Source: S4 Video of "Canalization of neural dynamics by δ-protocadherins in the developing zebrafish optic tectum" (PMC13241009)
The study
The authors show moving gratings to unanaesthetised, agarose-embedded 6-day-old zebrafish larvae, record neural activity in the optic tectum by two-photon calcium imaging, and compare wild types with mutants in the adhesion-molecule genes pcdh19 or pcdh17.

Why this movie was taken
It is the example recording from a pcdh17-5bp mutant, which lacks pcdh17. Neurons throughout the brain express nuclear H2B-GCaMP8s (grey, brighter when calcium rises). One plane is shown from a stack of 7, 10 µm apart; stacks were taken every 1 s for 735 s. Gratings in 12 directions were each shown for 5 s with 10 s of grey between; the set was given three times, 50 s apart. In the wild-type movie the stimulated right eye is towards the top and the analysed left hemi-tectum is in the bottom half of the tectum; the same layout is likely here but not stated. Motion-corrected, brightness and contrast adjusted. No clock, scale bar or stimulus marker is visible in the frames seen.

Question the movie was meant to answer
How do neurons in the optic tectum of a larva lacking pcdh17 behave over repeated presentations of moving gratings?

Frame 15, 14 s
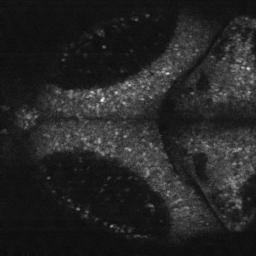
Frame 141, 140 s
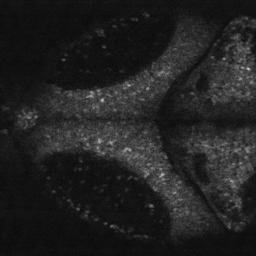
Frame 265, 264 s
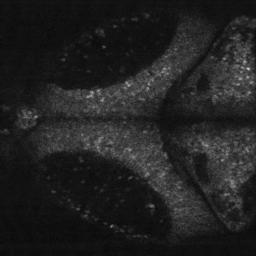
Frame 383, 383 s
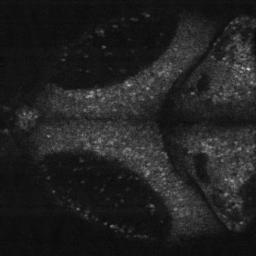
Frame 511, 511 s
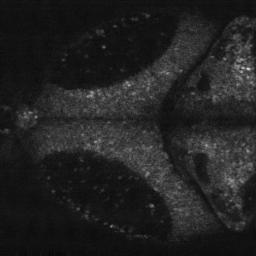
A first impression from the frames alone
The extra pulses before each set have a fixed timetable, and the second falls where a 50 s rest would end. Seen: the lower band brightens across much of its depth near 36-38 and 56 s, 268 and 285 s, and about 500 and 515 s, each pair recurring after about 230 s. The grating trains begin near 65, 295 and 525 s. Inference: if each 5 s grating is followed by the 50 s rest, the last grating ends near 235 s and the rest ends near 285 s, leaving 10 s of grey before the next grating at 295 s. The same sum gives about 515 s for the next cycle. The second pulse could thus be a response to the screen returning to grey or to a program restarting. The first pulse, about 15-18 s earlier, has no explanation in the stated protocol. According to the summary the wild-type recording lacks such pulses, so this is either a session difference or a difference in how strongly the tectum answers screen changes.

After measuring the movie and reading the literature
Fish brain responds to something the protocol omits
Before each of three sets of moving stripes, a patch of the fish's visual midbrain lights up twice on a fixed schedule; 3 of 3 mutant movies show this, the one wild-type movie does not, and a larva in the paper's Figure 1 seems to, so an undescribed event on the screen is a likelier cause than the mutation.

No display log, photodiode trace or second wild-type movie could be examined, so the cause below is inferred, and the one wild-type movie lacks the pulses.

What is seen is firm. In the pcdh17 mutant the stimulated tectal lobe lights up twice before each of three grating sets, about 30 and 15 s before the first grating, with a 230 s period. In a fixed disc the pulses are 1.8 to 4 times the median grating response, while sham times give almost nothing. In a scan of 198 discs, 56 and 89 respond in every cycle, against none at five sham phases. The upper lobe and background do not follow.

The reader's schedule is right but the arithmetic is not. A rest counted from the last grating would end at 285 s; the second pulse begins near 280 s. A pair also occurs before any grating, and none of the three movies with pulses shows one at 725 s after the last set. A 50 s lead-in plus 180 s of gratings, looping from 15 s, fits every onset. After-effects and learned expectation are therefore unlikely.

The response is mostly confined. In this fish and in pcdh19-10bp both pulses fill a more compact patch than any grating; in pcdh19Δprom only the second does. I infer an undescribed screen event, perhaps a local one. The slower second pulse would suit something expanding or dimming, but the pixels cannot identify it. A frame-to-frame flicker from 15 to 35 s points the same way, but it rests on ten frames and does not exceed its null in one of the three fish.

Mutant movies show the pulses in 3 of 3, wild type in 0 of 1, and nowhere in that plane of the wild-type band. Alone, this would suit a mutant trait. Against it, several cells in Fig. 1F, from a larva that is wild type by context but not by label, show a similar pair between trials, read by eye. A different program version for S1, or another plane, seems likelier; a difference in sensitivity is untested.

Methods mention only gratings and grey, and the other figures of this experiment use the 180 s grating windows or summaries. If only some fish received the lead-in, carry-over into the first gratings would need checking; I have not shown this. A compact tectal response to a screen event is ordinary (compare). What remains new is a protocol detail for users of these data.

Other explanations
1. Reader's version: grey returns when a 50 s rest counted from the last grating's end is over (285, 515 s). Against: P2 begins at about 280 and 510 s, and a pair precedes the first grating. About 5% as stated; a program restart as such is part of the best explanation.
2. Genotype as sole cause. For: mutant movies 3 of 3, wild type 0 of 1. Against: a similar pair in the Fig. 1F larva, wild type by context but not by label; shared clock times in three fish. About 7%. It cannot be excluded from the movies alone.
3. Expectation or entrainment by the gratings. Against: present before the first set, absent at 725 s in 3 of 3. Under 2%.
4. Spontaneous tectal assembly. Against: same phase in 3 fish and 3 cycles. Under 1%.
5. Motion, focus, laser or display scaling. Against: one lobe only, no step in background or upper lobe. About 1%.

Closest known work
Nearest: PMC13241009 (source, opened): a similar pair is plotted in Fig. 1F without comment. Left as new: the patch, the 15 s grid, presence in 3 mutant movies and absence from S1.
PMC8568047 (opened at passages): tectal cells respond to looms, isoluminant expansion and dimming. Same: tectal responses to repeated non-grating screen events. Differs: declared stimuli, brain-wide light-sheet imaging.
PMC5054398 (opened at passages): one stimulus activates a spatial ensemble, most reliable at its centre. Same: compact repeatable group. Differs: declared moving bars.
PMC10014075 (not opened, search text): separates expansion from dimming. PMC4548223 (not opened, search text): light and dark flashes excite tectal neuropil.
No paper found reports this lead-in; searches cover titles and abstracts only.

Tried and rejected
P1 and P2 as the first two of 12 gratings: rejected; 12 responses follow from 65 s, as in S1. Pixel selection bias: a fixed disc and an unselected scan agree. The stimulus fell elsewhere on S1's band: no disc responds in this plane. Fourth P1 at 725 s: absent in main, S2, S3.
Measurements against my reading: S1 negative; one S1 value of 9.6 at 495 s, unrepeated; S2 P1 not compact and unlike P2; S2 alternation within its null; alternation absent in main block 3 and in later blocks of S2 and S3 (1.0 in S3 block 2 is within null); main band beyond 35 px changes up to 8.1%. One S2 sham of 19.6 at 487 s overlaps the P1 that starts near 494 s. An early script failed.

